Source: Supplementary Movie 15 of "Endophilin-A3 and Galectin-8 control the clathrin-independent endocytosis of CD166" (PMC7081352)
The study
The authors study how the cell-surface adhesion protein CD166 (ALCAM) is taken up into cells, whether the membrane-curving protein endophilin-A3 (endoA3) has a part in this, and whether either protein matters for the adhesion and migration of cancer cells.

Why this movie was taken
It is one of a set of wound-healing assays run on several cancer cell lines that differ in their own levels of endoA3 and CD166. The cells here are wild-type SUM159 (human breast carcinoma). They were treated with siRNA, grown to confluency on both sides of a silicone insert, and filmed after the insert was removed to leave a cell-free gap. Four panels: siCtrl, negative control (top left); siEndoA3 (top right); siCD166 (bottom left); both siRNAs together (bottom right). Bright-field, no fluorescent marker, 10× objective, 37 °C, one image every 10 min; the printed clock (h:min) runs from 00:00 to 46:00. No scale bar is given.

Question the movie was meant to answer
How do the cells and the gap behave over time under each siRNA treatment, and do the four conditions differ?

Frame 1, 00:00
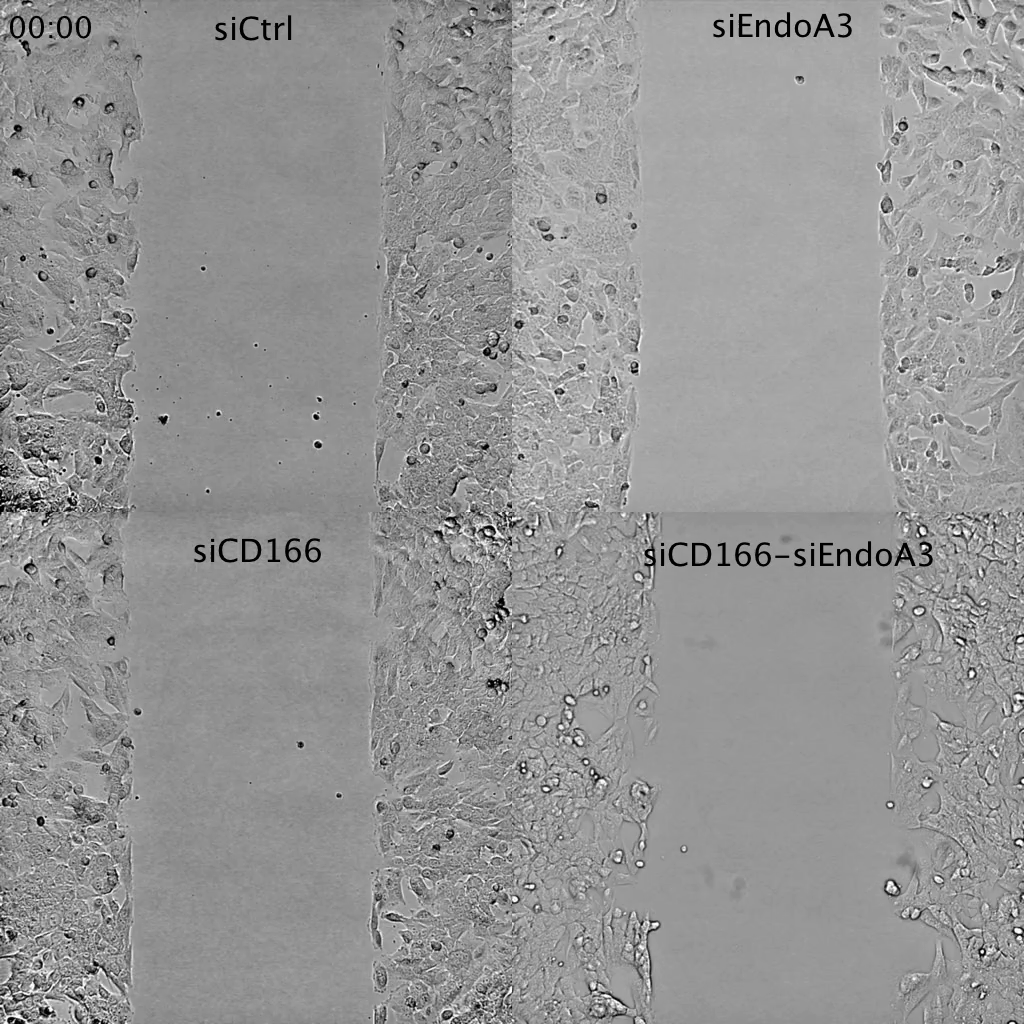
Two sheets of SUM159 breast carcinoma cells face each other across bare substrate, just released from the insert that held them apart. From other work, this line is mesenchymal-like: its cells usually invade free space by extending actin-driven lamellipodia, gripping the substrate through integrins and pulling their rear forward, with fairly loose contacts between neighbours. CD166, an immunoglobulin-family adhesion protein, binds CD166 on adjacent cells. Its surface level depends partly on uptake, in which endoA3, by bending membrane, may take part. Silencing either protein, or both, asks whether CD166 or its uptake restrains or supports migration; division can also help fill the gap over 46 hours.

Migration has not visibly begun. Most margins are still straight, with cells lying along the former insert wall and no broad protrusions into the gap, and the four gaps start at roughly similar widths. The sheets are not perfectly confluent: small holes occur in all conditions, and the double-knockdown margins are the most ragged, with deep bays. That is a starting difference, perhaps from seeding or insert removal, and not yet evidence of a knockdown effect. Scattered rounded cells could be dividing, dying or poorly attached. Knockdown itself cannot be seen in bright-field.

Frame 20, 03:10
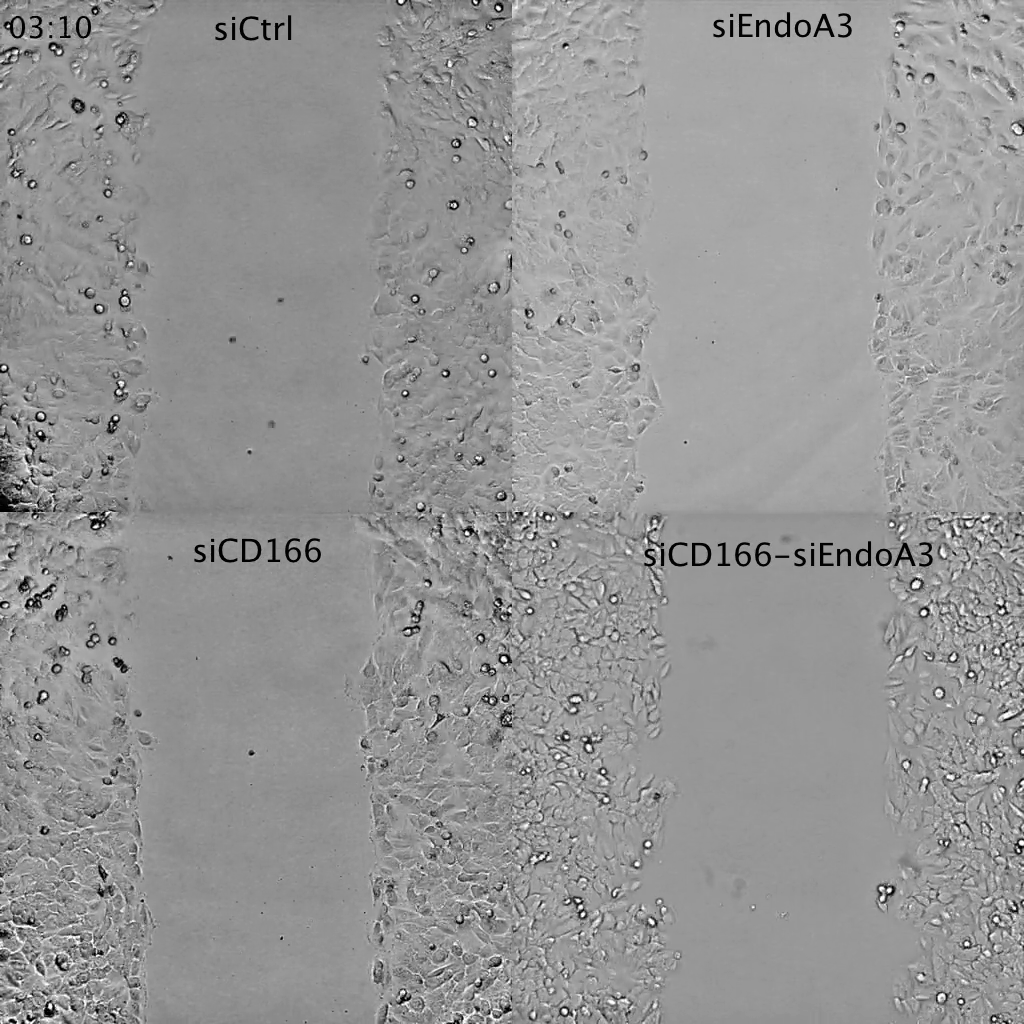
The sheets have moved from static margins to early spreading, but gap closure has barely started: each gap has lost only a few percent of its width. In all four conditions some border cells have turned away from the former insert wall, and single cells or small groups bulge a little into the free space, while other stretches, most clearly along both siCD166 margins and one siEndoA3 margin, still lie straight with cells along the old wall. Each front has advanced by roughly a cell width or less. Probably the bulging cells are building lamellipodia and new integrin adhesions on the bare substrate.

Cells are filling space inside the sheets faster than they cross the gap: most of the small holes seen at the start have closed, and the deep bays in the double-knockdown margins have partly filled, so those fronts are straighter. This supports treating that raggedness as a starting difference. Rounded cells remain common and look more conspicuous; some may be dividing, but a focus change also makes them stand out.

No condition is clearly ahead, so an effect of CD166 or endoA3 loss cannot yet be judged.

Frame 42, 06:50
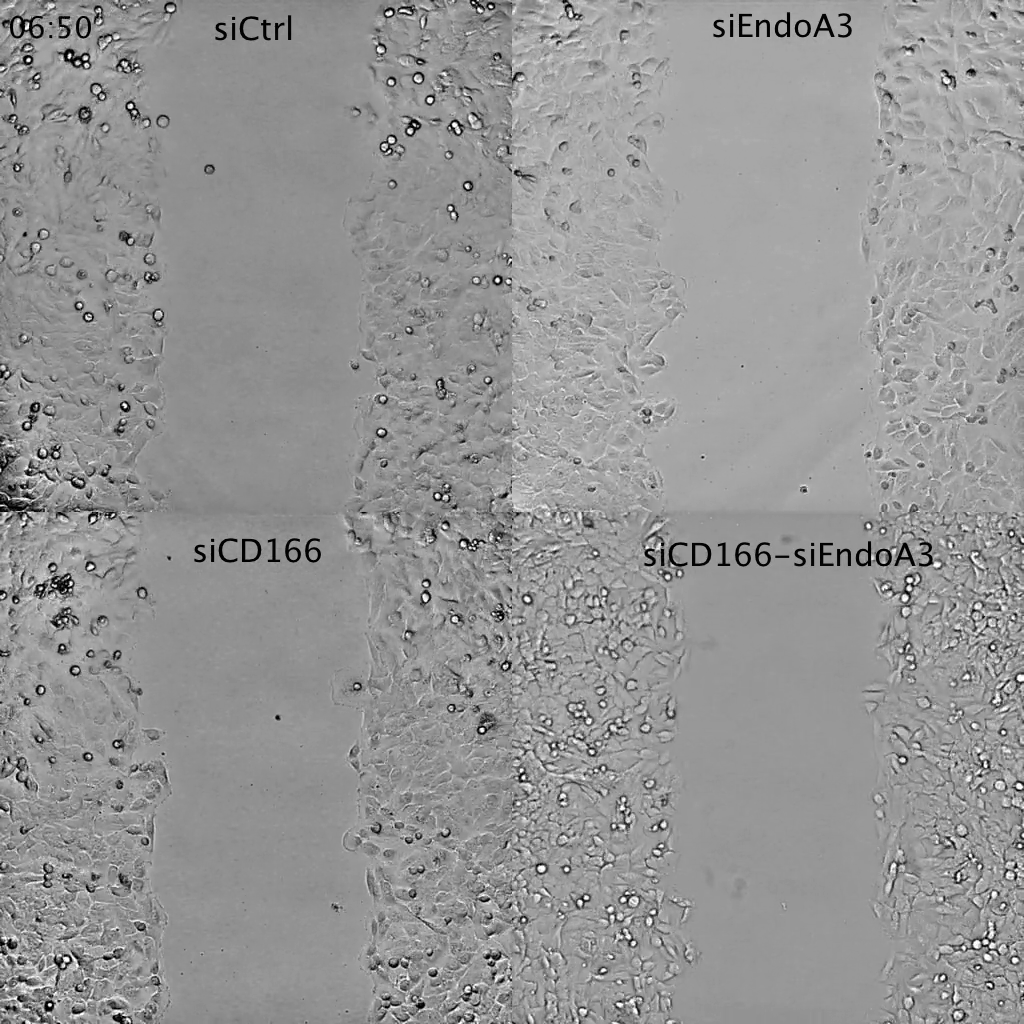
The sheets have moved from local spreading to steady advance. In every condition both margins have pushed further into the gap, which has narrowed by roughly a tenth to a sixth since 03:10. The cells mostly move as connected fronts, with small groups bulging ahead and few escaping singly, so neighbours stay in contact even in this mesenchymal-like line.

At one siCD166 margin, the border cell that leads with a broad, thin lamella also divides. It rounds up by 05:30, leaving part of the lamella's outline on the substrate, is a tight pair by 06:10, and by 06:50 is re-spreading behind a broad lamella. Cells given this siRNA can therefore protrude, grip, divide and protrude again at the front. Such lamellae probably pull the front forward, while cells behind follow.

Rounded cells are plentiful, especially in the double knockdown. Some are evidently mitotic, but the clump forming on the siCD166 sheet looks more like loosely attached or dying cells gathering. The round cell in the control gap probably drifted there.

Control and double knockdown are perhaps marginally ahead, but the difference is no larger than the unevenness along each front, so no knockdown effect is established.

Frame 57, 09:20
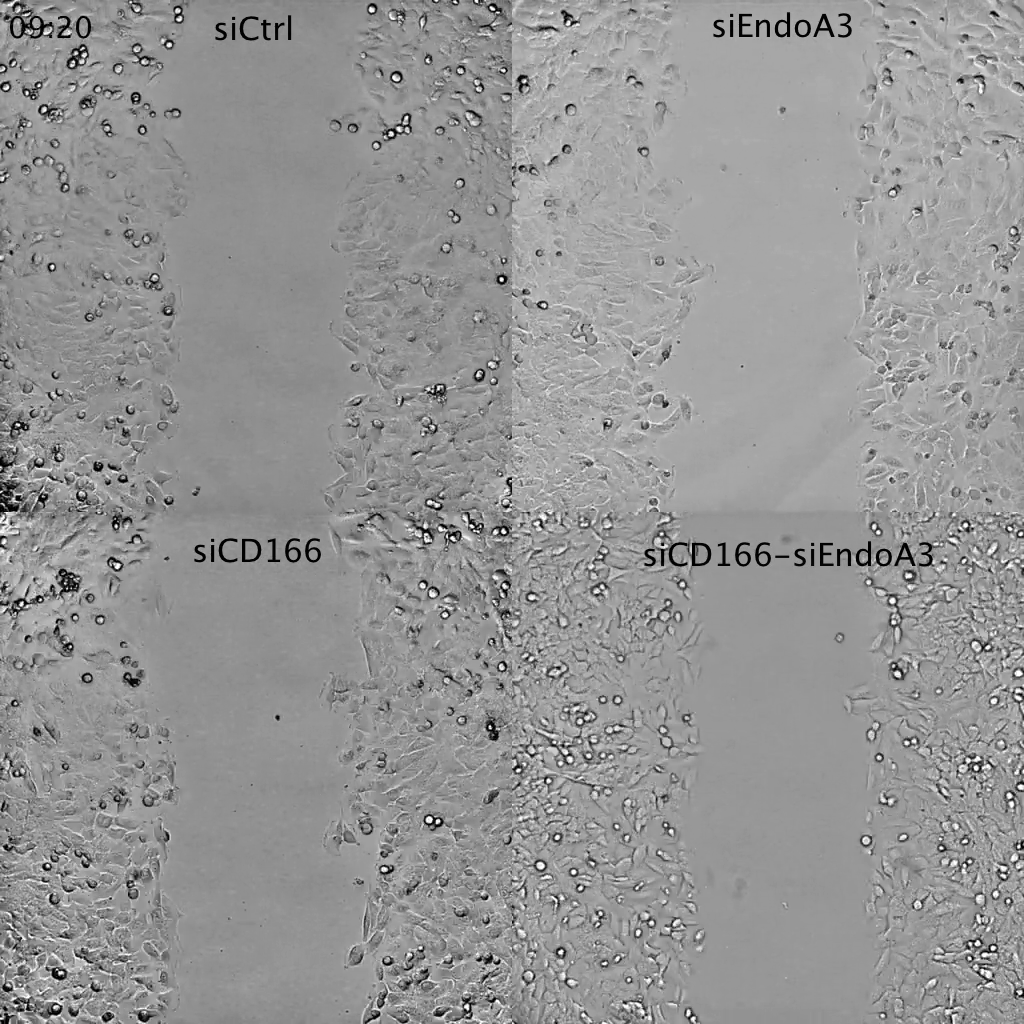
Both margins keep advancing in all four conditions, and closure is faster than before, with the gaps losing roughly a tenth to a sixth of their width in two and a half hours. Fronts are becoming more scalloped as border cells stretch toward the bare substrate with neighbours close behind. The daughters of the siCD166 border cell that divided now head a small bulge, and farther along that margin a spindle-shaped cell points along the free edge.

At the opposite siCD166 margin, another front cell divides: it is round by about 07:10 and a tight pair at 07:30, and then re-spreads as a thin, elongated outline just ahead of the sheet. Cells given this siRNA can thus finish mitosis and re-attach on bare substrate. By contrast, the round cell in the control gap crosses to the far margin without spreading, which supports passive drift.

Control, siEndoA3 and double-knockdown gaps are about equally wide. The siCD166 gap is slightly the widest and narrowed least in this interval, but the difference is small for one field each. The double knockdown shows no additive effect.

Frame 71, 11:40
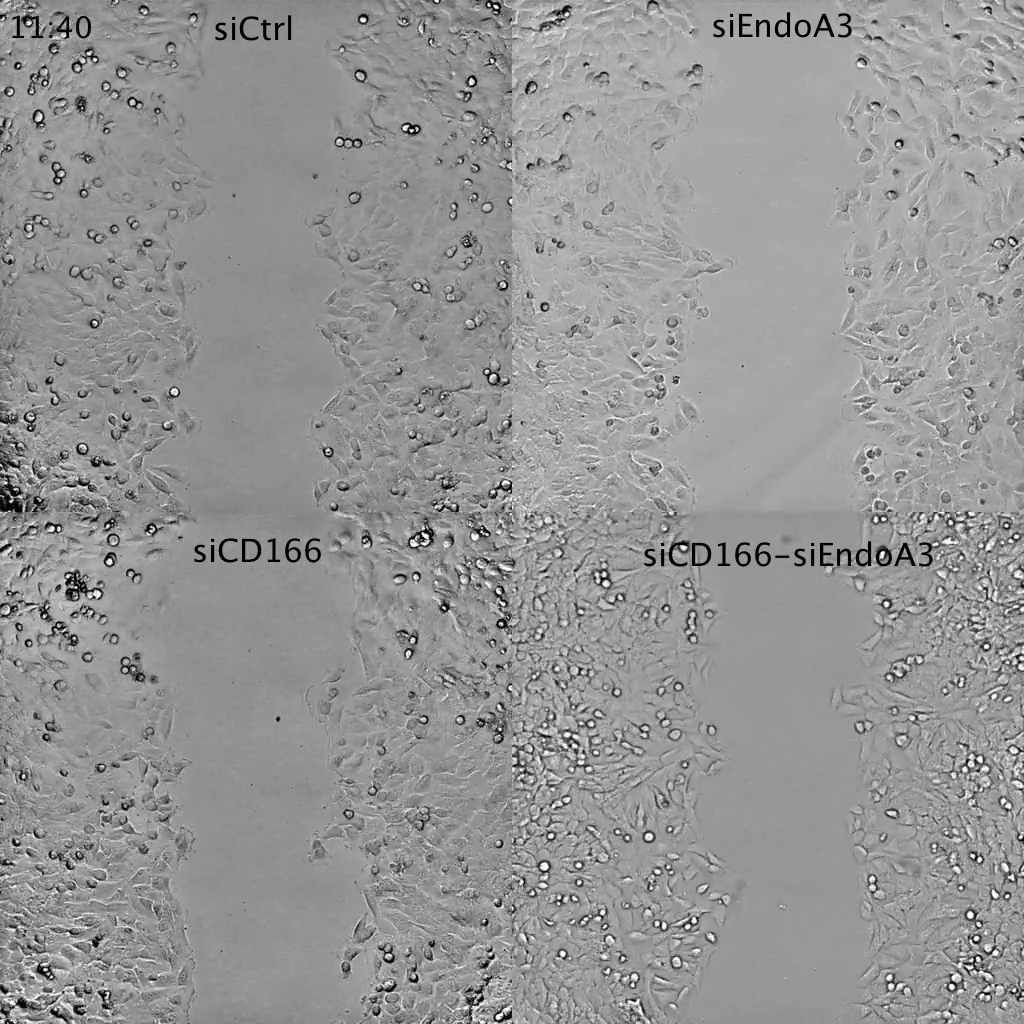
Both sheets still advance as connected fronts in all four conditions, at a pace much like the previous interval: each gap loses roughly another tenth to a fifth of its width. Border cells increasingly point into the free space with neighbours aligned behind them. At one siEndoA3 margin a few elongated cells form a pointed bulge, and the double-knockdown fronts also push out broad bulges. Traction by front cells, passed back through cell contacts, probably draws followers along, so neither knockdown abolishes this coordination.

The re-spread siCD166 cell that lay just ahead of its sheet stays attached but becomes so thin that it is hard to tell from the front behind it. The rounded clump in that condition does not spread, which fits loosely attached or dying cells better than division.

Control, siEndoA3 and double knockdown remain closely matched, while the siCD166 gap is now the widest by about a tenth. That is little relative to the scalloped edges, so an effect of losing CD166 or endoA3 remains unproven.

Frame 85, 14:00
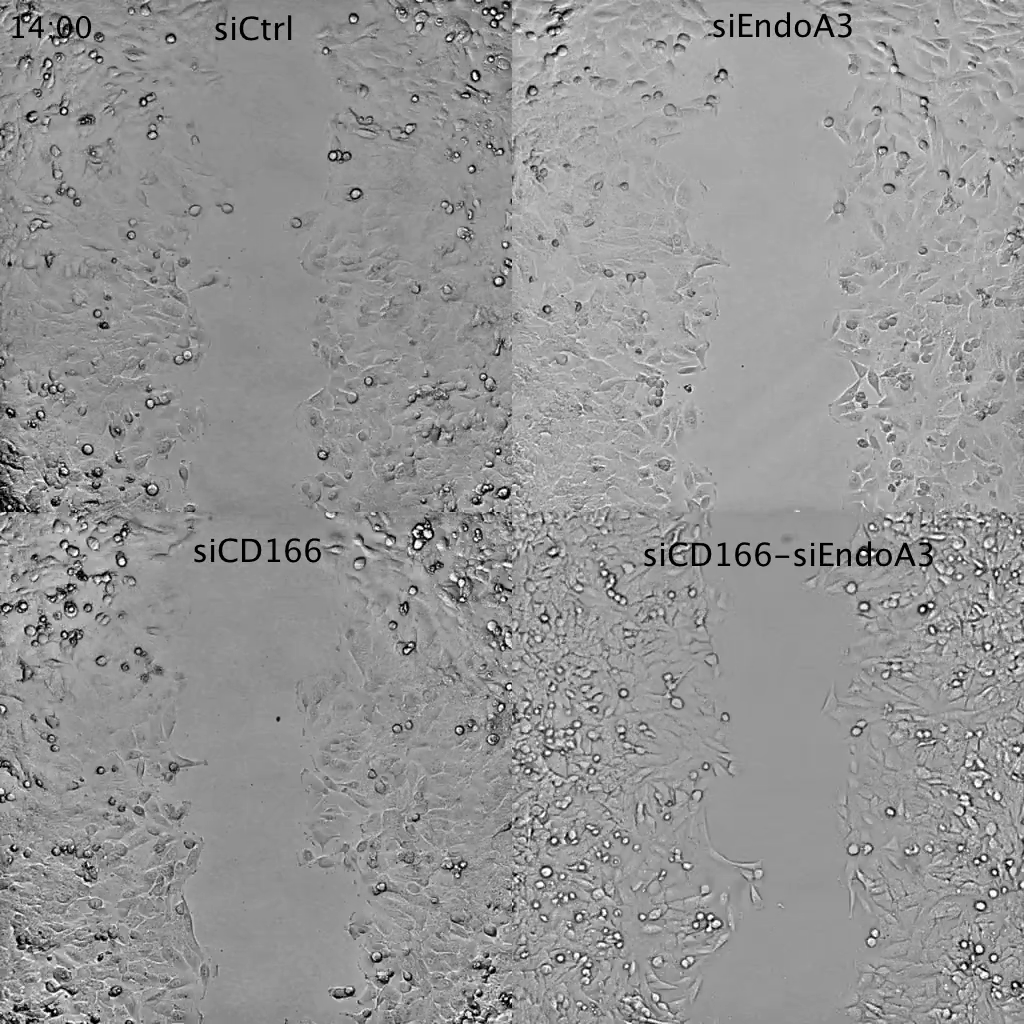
Both sheets keep migrating at about the same pace in all four conditions, and each gap loses roughly another tenth to a fifth of its width, but the cells leading the advance change. The pointed siEndoA3 bulge barely moves forward while its flanks fill in, so leadership is probably temporary, passing between border cells. At one double-knockdown margin, a leader appears as a tight rounded pair at about 12:30, probably after division, and within half an hour cells there are stretched again. They then run ahead, linked to the sheet by a long, thin process. They protrude and grip strongly, while slow rear release or persisting contacts probably keep them tethered.

The siCD166 sheet catches up with the thin cell that had lain ahead, so reduced CD166 does not prevent neighbours from rejoining. The rounded clump farther back in the same sheet loosens into scattered cells, which supports weak attachment. At one control front a cell is round by 13:00 and a pair by 13:30, so front cells divide there too.

Control, siEndoA3 and double knockdown are down to about half their starting width; siCD166 still has about three-fifths of its gap open. The lag is growing, but one field does not establish a knockdown effect.

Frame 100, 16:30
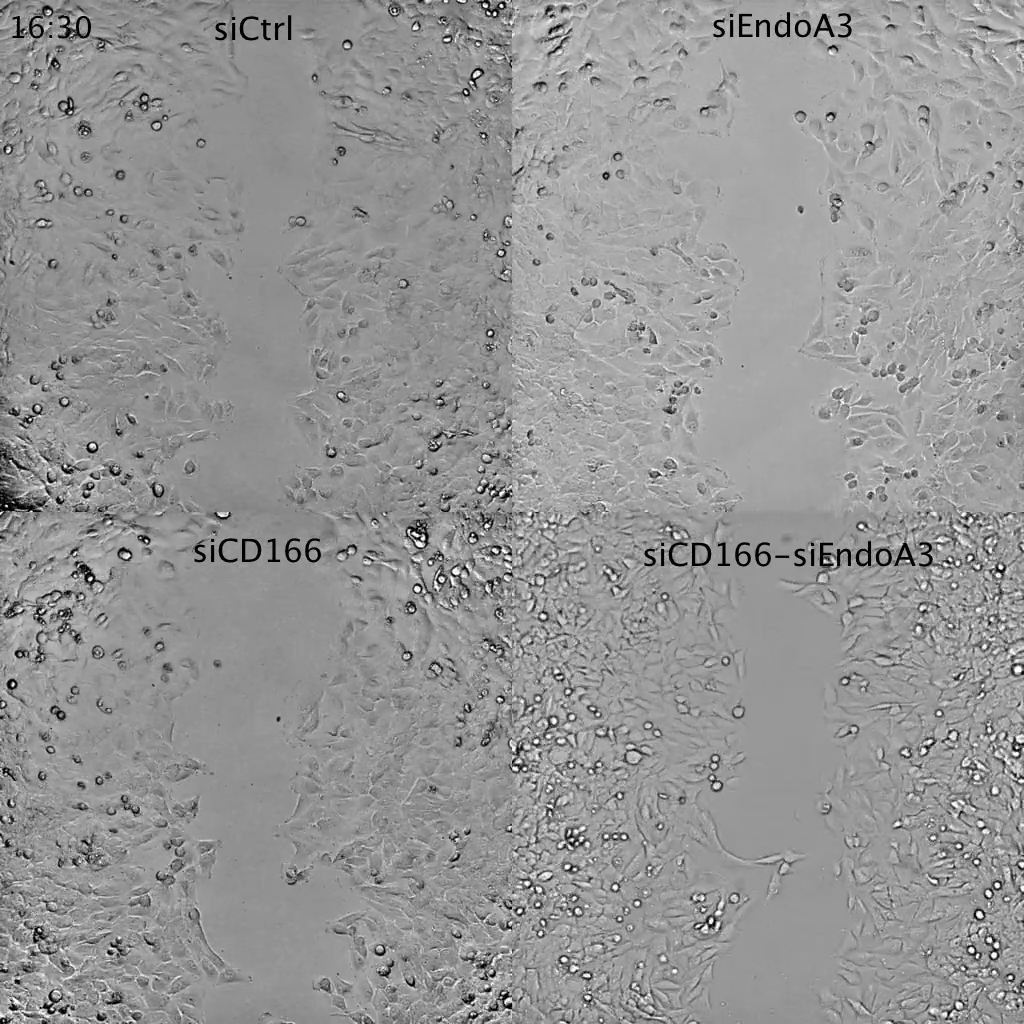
The sheets keep closing by collective migration. Control, siEndoA3 and double-knockdown gaps each lose roughly a fifth to a quarter of their width, and the siCD166 gap somewhat less. Both control fronts move in with many stretched cells. One flat cell at the tip of a control front rounds up by 15:30 and is a tight pair by 15:50, so a border cell here stops leading in order to divide while neighbours continue.

The double-knockdown leaders go furthest, to within a few cell widths of the opposite margin, yet the long process behind them persists. They probably pull hard against a rear or neighbour that has not let go, so losing both proteins, if knockdown is effective, does not prevent protrusion, grip or long-lived attachment. Some siCD166 border cells also stretch far out, including one with a broad spread tip and a drawn-out body, while a siEndoA3 cell extends long, thin processes along the opposite edge of its gap.

The siCD166 gap is uneven, narrow in places but still wide where rounded cells are plentiful, and it is now clearly the widest. Control and double knockdown are about equally narrow with siEndoA3 close behind, so nothing yet suggests slower closure after endoA3 knockdown.

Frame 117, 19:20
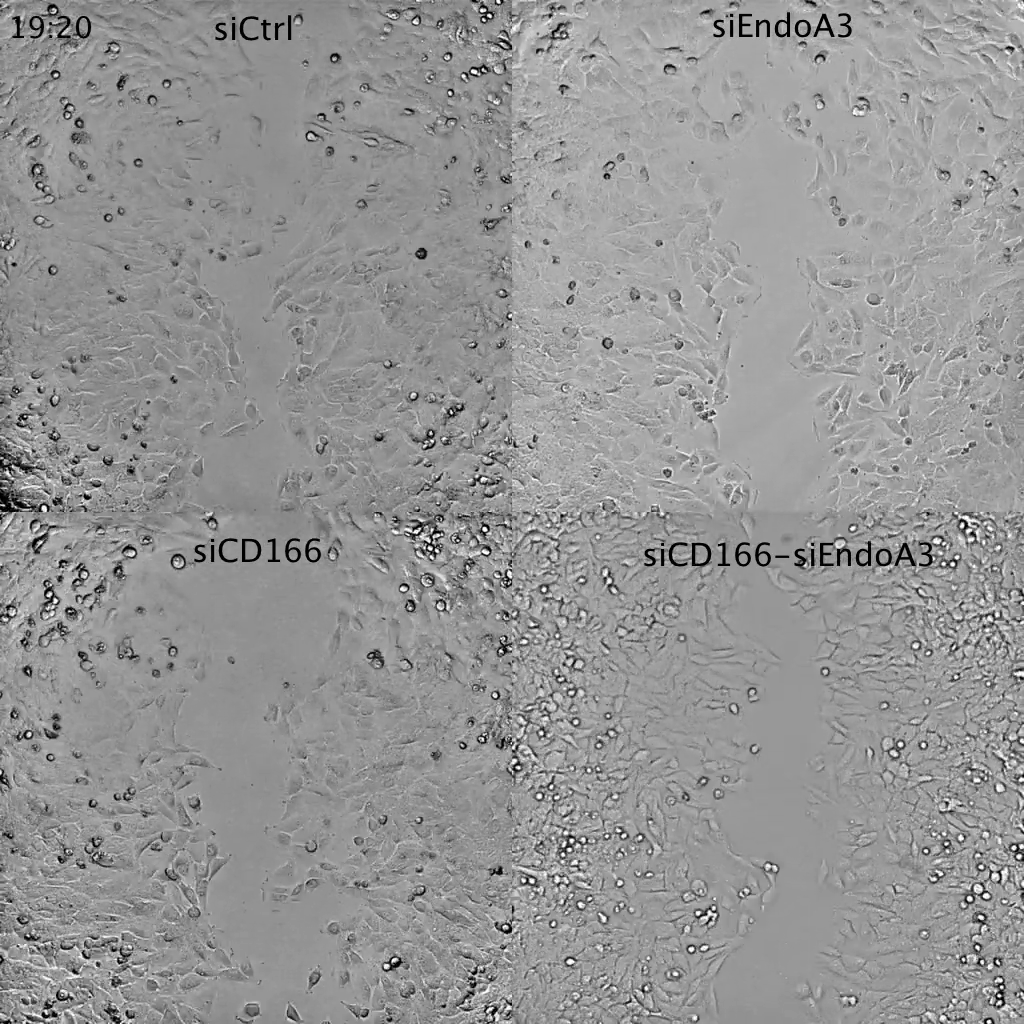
The sheets are still closing by collective migration, and in places opposing fronts are now only one or two cell widths apart. The control gap closes fastest in this interval, losing more than a third of its width, siEndoA3 about a third and the double knockdown and siCD166 roughly a quarter.

In the double knockdown, the leaders give up their lead because they divide. A cell at the root of the long process rounds by about 17:00 and is a pair by 17:40; the leading cell stays stretched until about 18:30, rounds into a single bright cell by 19:00, and is a tight pair by 19:20. Mitotic rounding probably loosens its integrin grip and draws it back, while the sheet fills in around the process. Leadership here is interrupted by mitosis rather than by failed adhesion.

The siCD166 cell with the drawn-out body shortens as followers close up behind its broad tip, so its rear can release and catch up. That gap stays widest beside the many rounded cells, suggesting that local sheet condition also limits advance.

The siEndoA3 fronts push in strongly and nearly meet at one place. Control is now slightly the narrowest, but siEndoA3 and double knockdown are close behind and only siCD166 clearly lags.

